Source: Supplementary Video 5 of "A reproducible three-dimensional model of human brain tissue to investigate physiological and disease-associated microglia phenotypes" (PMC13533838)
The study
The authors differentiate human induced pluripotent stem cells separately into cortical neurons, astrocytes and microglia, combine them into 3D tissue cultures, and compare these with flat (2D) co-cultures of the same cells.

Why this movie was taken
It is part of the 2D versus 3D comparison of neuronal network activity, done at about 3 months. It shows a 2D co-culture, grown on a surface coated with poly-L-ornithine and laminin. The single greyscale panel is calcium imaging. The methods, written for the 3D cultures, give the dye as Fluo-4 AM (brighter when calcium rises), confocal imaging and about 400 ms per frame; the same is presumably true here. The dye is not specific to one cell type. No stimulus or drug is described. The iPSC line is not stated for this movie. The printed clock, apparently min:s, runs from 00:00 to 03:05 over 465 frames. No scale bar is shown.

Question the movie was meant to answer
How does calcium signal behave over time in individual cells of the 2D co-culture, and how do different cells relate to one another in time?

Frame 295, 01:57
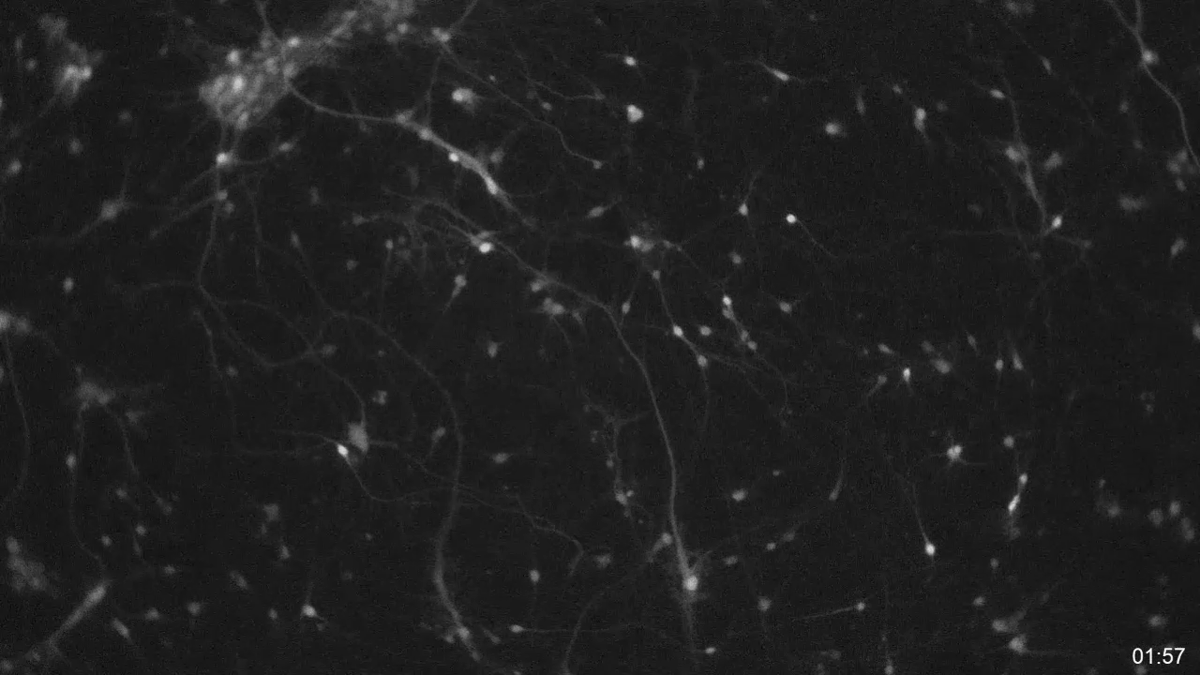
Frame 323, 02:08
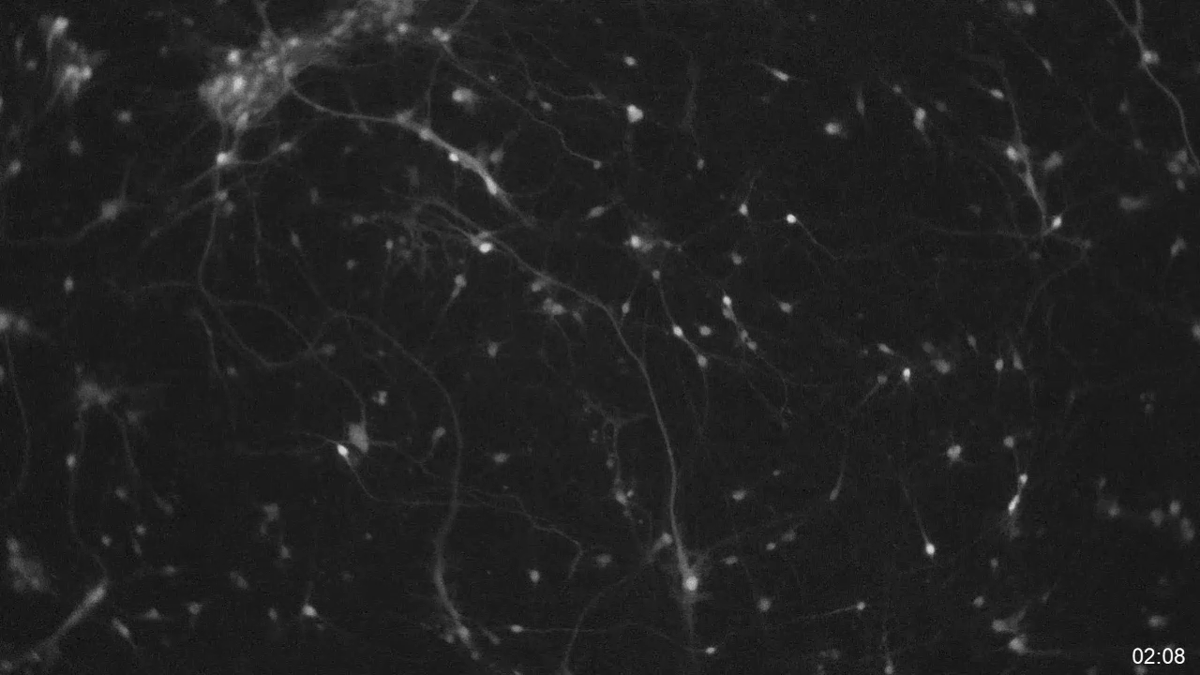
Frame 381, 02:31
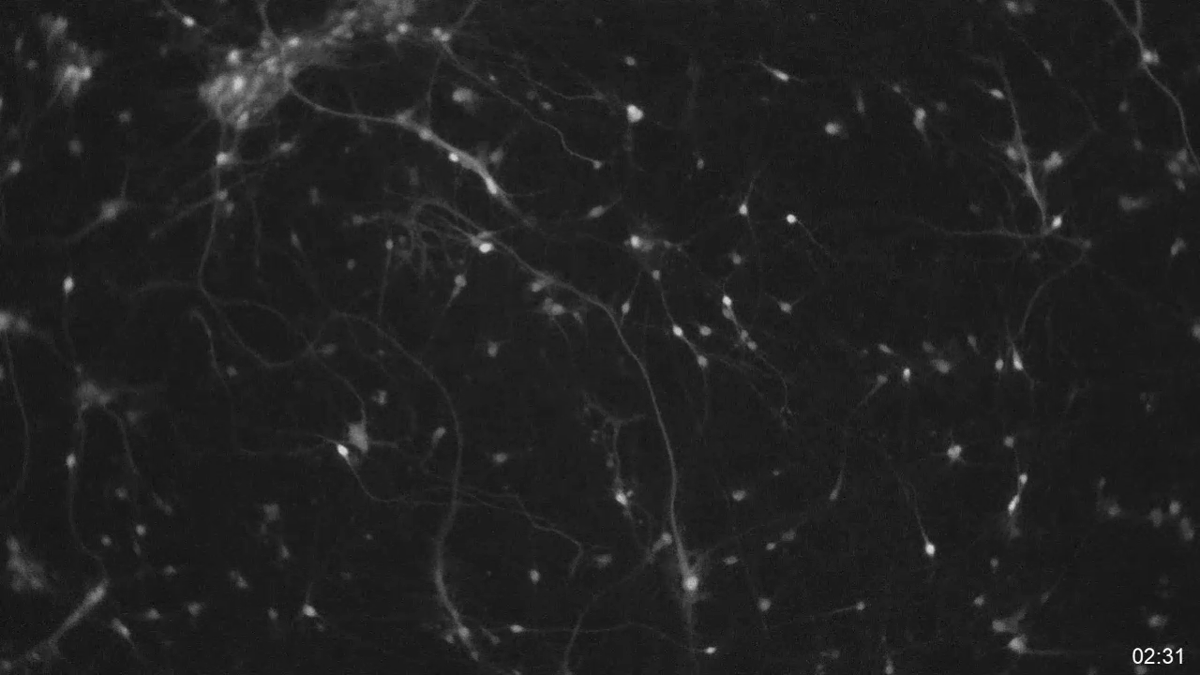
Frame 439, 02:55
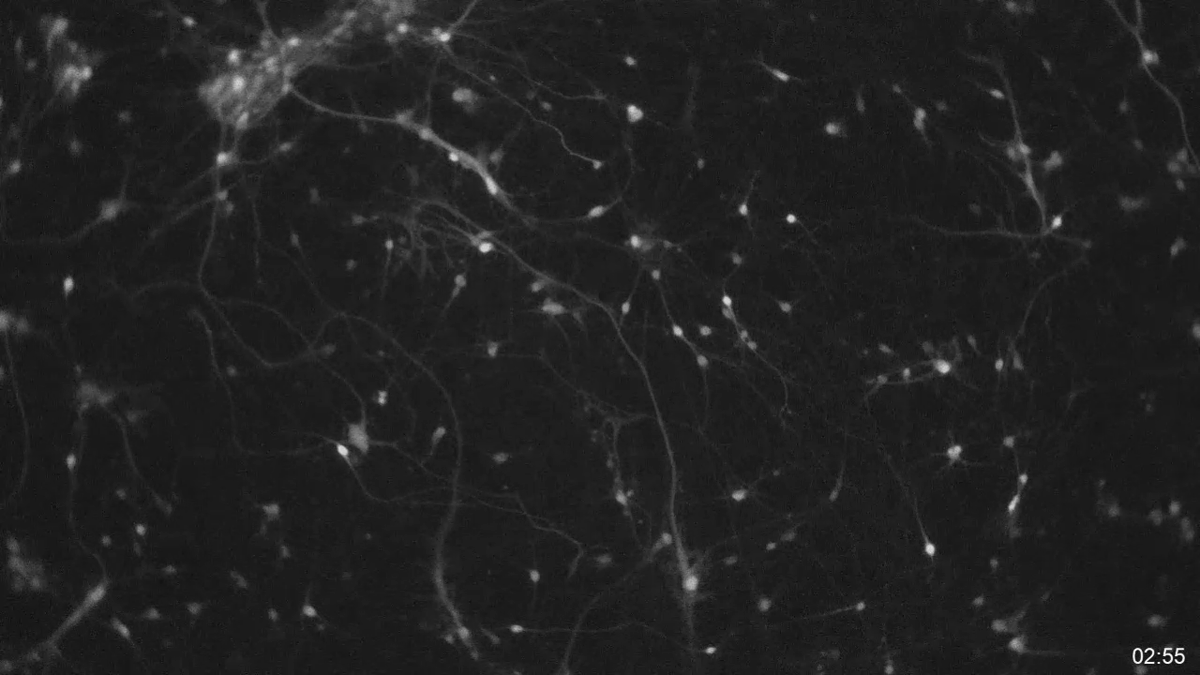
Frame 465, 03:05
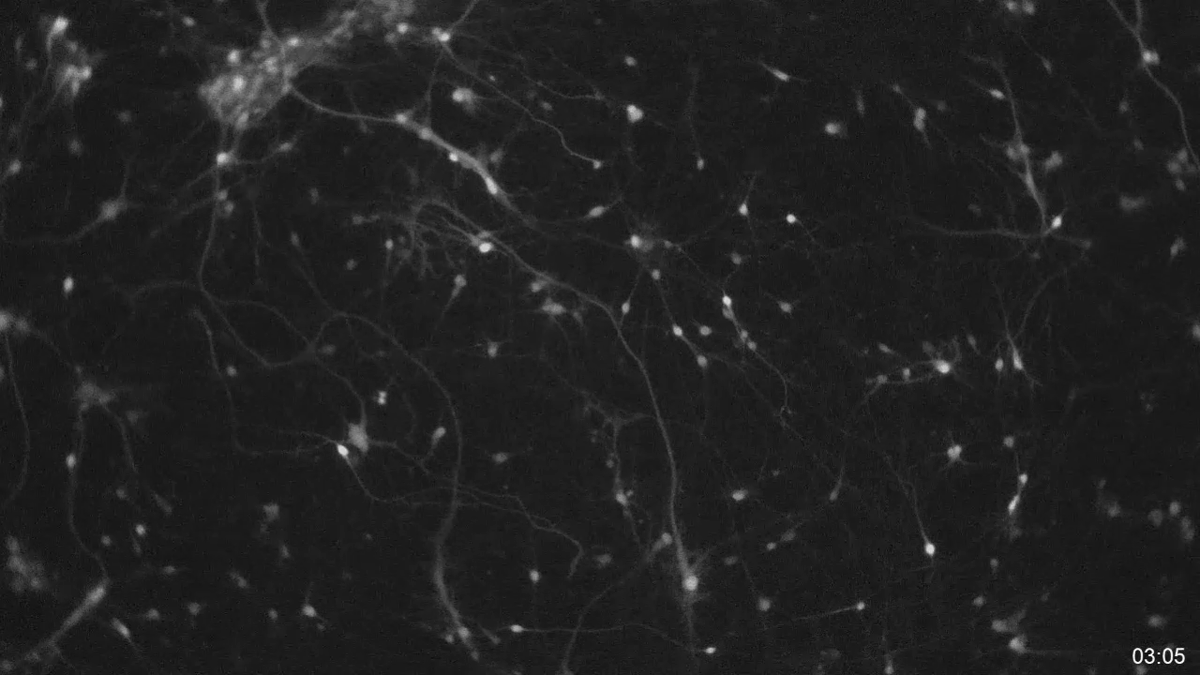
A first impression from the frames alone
The same cell clears calcium after its first event but holds a plateau in soma and branches after its second. Seen: after the onset near 00:53 the branches had mostly faded within about 15 s, and the soma half-cleared in about 25 s. After the onset near 02:37 the branches keep their level for the remaining 28 s and the soma stays bright to the end. Known: thin branches clear fast because of their large surface for their volume, so a sustained branch signal needs continued entry or release, or failed removal. Inference: the cell may have switched to a depolarised plateau (persistent sodium or L-type calcium current, NMDA plateau), to store-operated entry, or to early calcium dysregulation. The branch plateau is the stronger evidence, because the soma is near the display ceiling. The nearby stellate cell cleared its second event no more slowly than its first (about 14 s against 17 s), so a field-wide loss of calcium removal does not explain it easily.

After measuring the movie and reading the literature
Same cell: brief, then sustained calcium rise
One branched human stem-cell-derived brain cell in a flat culture switched its calcium on twice, and its branches began to dim after about 6 seconds the first time but stayed bright for the remaining 28 seconds of the movie the second time.

What cannot be tested comes first: there is no voltage, drug or cell marker, the second event is cut off by the end of the movie, and the paper's plotted panel (Extended Data Fig. 5i) could not be opened. The result is one cell and one pair of events.

Within those limits the reader's observation is right. In the first event the branches rise at frame 132, stay level to frame 147, break at 148 and decay with a time constant near 5 s; 16% of the rise is left after 25-28 s. In the second, from frame 394, 100% is left at the same lag. Seven of seven branch segments agree. The soma follows more slowly.

The obvious artefacts do not explain it. The soma is below the display ceiling and drift is negligible. A sudden change at frame 212, probably refocusing, lies between the events; pixels whose baseline it did not alter show the same contrast. The nearby stellate cell loses about three quarters of its branch signal while the target holds.

The reader's contrast should be reworded. The first event is itself a short plateau with a sudden end, so the difference looks like how long the signal was held, not only how fast it was cleared. Branches reach half-rise within 0.7 frame in event 1 and 1.3 frames in event 2, ahead of the soma, which suggests a cell-wide switch with continuing calcium entry. That is inference. Against it, the first fall is staggered across branches, the second rise is ragged, and the second rise is smaller, so the level is only roughly the same. A glial cell, light damage or a saturated dye remain possible.

Is it special? Of 12 repeating sites, only the target and one fragment-like body went from a short event to one still high after more than 26 s. Several cells vary two-fold or more, one shortens more than four-fold, and the cell at 189,21 held for 34 s and then declined. Variable duration is therefore ordinary in this field, and a long hold need not mean death. The target is the clearest example because its branches can be measured.

The source text mentions only spontaneous firing of single cells in 2D. Plateaus of about 40 s in soma and neurites, with L-type entry, are known in cultured cortical neurons after mechanical stimulation. What is left as new is a brief and then a long event in the same unstimulated human cell: a modest case of a known kind.

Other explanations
1. Glial event (astrocyte, microglia or precursor) with store release and store-operated entry (0.2). For: non-specific dye, soma tau 25 s, branches curling near other somata, staggered fall. Against: near-simultaneous rise. Not excluded.
2. Failed removal or early calcium dysregulation, possibly light-driven (0.15). For: onsets per 100 frames 5, 9, 12, 19, then 12 in the last 65; no recovery seen. Against: flat, not climbing; rise no larger than in event 1; other cells still clear late (630,61; stellate cell).
3. Repeated firing or continuing synaptic drive merged by slow frames or a saturated dye (0.13). No ripple: sd 0.43 against baseline 0.37 grey levels, but saturation would hide it.
4. Focus step, compression, drift or overlapping process (about 0.02): the frame-212 change is real but separates the events; all 7 segments and stable-baseline pixels agree.

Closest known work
NEAREST: PMC10673841 (opened at passages): cultured cortical neurons; mechanically evoked calcium plateaus of 41.7 s mean against 9.2 s spikes, in soma and neurites, with depolarisation, about half reduced by nifedipine, amplitude unchanged by 2-APB. Same: tens-of-seconds soma-and-neurite plateau, and one neuron can give both spikes and plateaus. Differs: evoked by a pipette. LEFT AS NEW: only that, without a described stimulus, one human iPSC-derived cell gave a brief and then a long event.
PMC11452489 (opened at passages): spontaneous plateau depolarisations underlie large calcium transients; hundreds of milliseconds.
PMC5671755 (opened at passages): human midbrain stem cells; long-lasting rises in calcium-depleted cells, attributed to influx.
PMC4877528 (opened at passages): review of early cortical activity.
PMC13099384 (searched inside, no match). PMC7642238 (opened): light in standard media can harm human neurons; relevant to rival 2.

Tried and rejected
Display ceiling: rejected. Focus step at frame 212: real, cannot create the difference. Drift, and a neighbouring process supplying the signal: rejected.
Field-wide slowing with time: not supported. Time above 85%, event by event (x,y): 60,24 8.0 then >10.0 s (cut off); 956,450 8.0, 7.2, 9.6; 630,61 9.6, 8.8; 68,283 5.6, 12.8; 782,76 11.6, 9.6; 294,42 15.5, 21.5, 4.8, 8.0, 5.6; 222,158 14.8, 6.8, 6.0; 270,61 6.4, 5.6, 3.6, 4.4, 7.6; 1008,441 6.4, 5.6, 12.8, 8.0; 243,117 5.6, 5.2, 4.8, 4.4, 6.0. Target soma 14.4 then >26.7. So durations vary two-fold or more in several cells, and in 294,42 they shorten more than four-fold.
Uniqueness of long plateaus: rejected; 189,21 stayed above 85% for 34 s, then declined, and 1057,160 for 29 s. Exactly equal plateau level: withdrawn, since the rise differs. First crop showed the stellate cell, not the target; a check ran out of memory and was redone as a check.

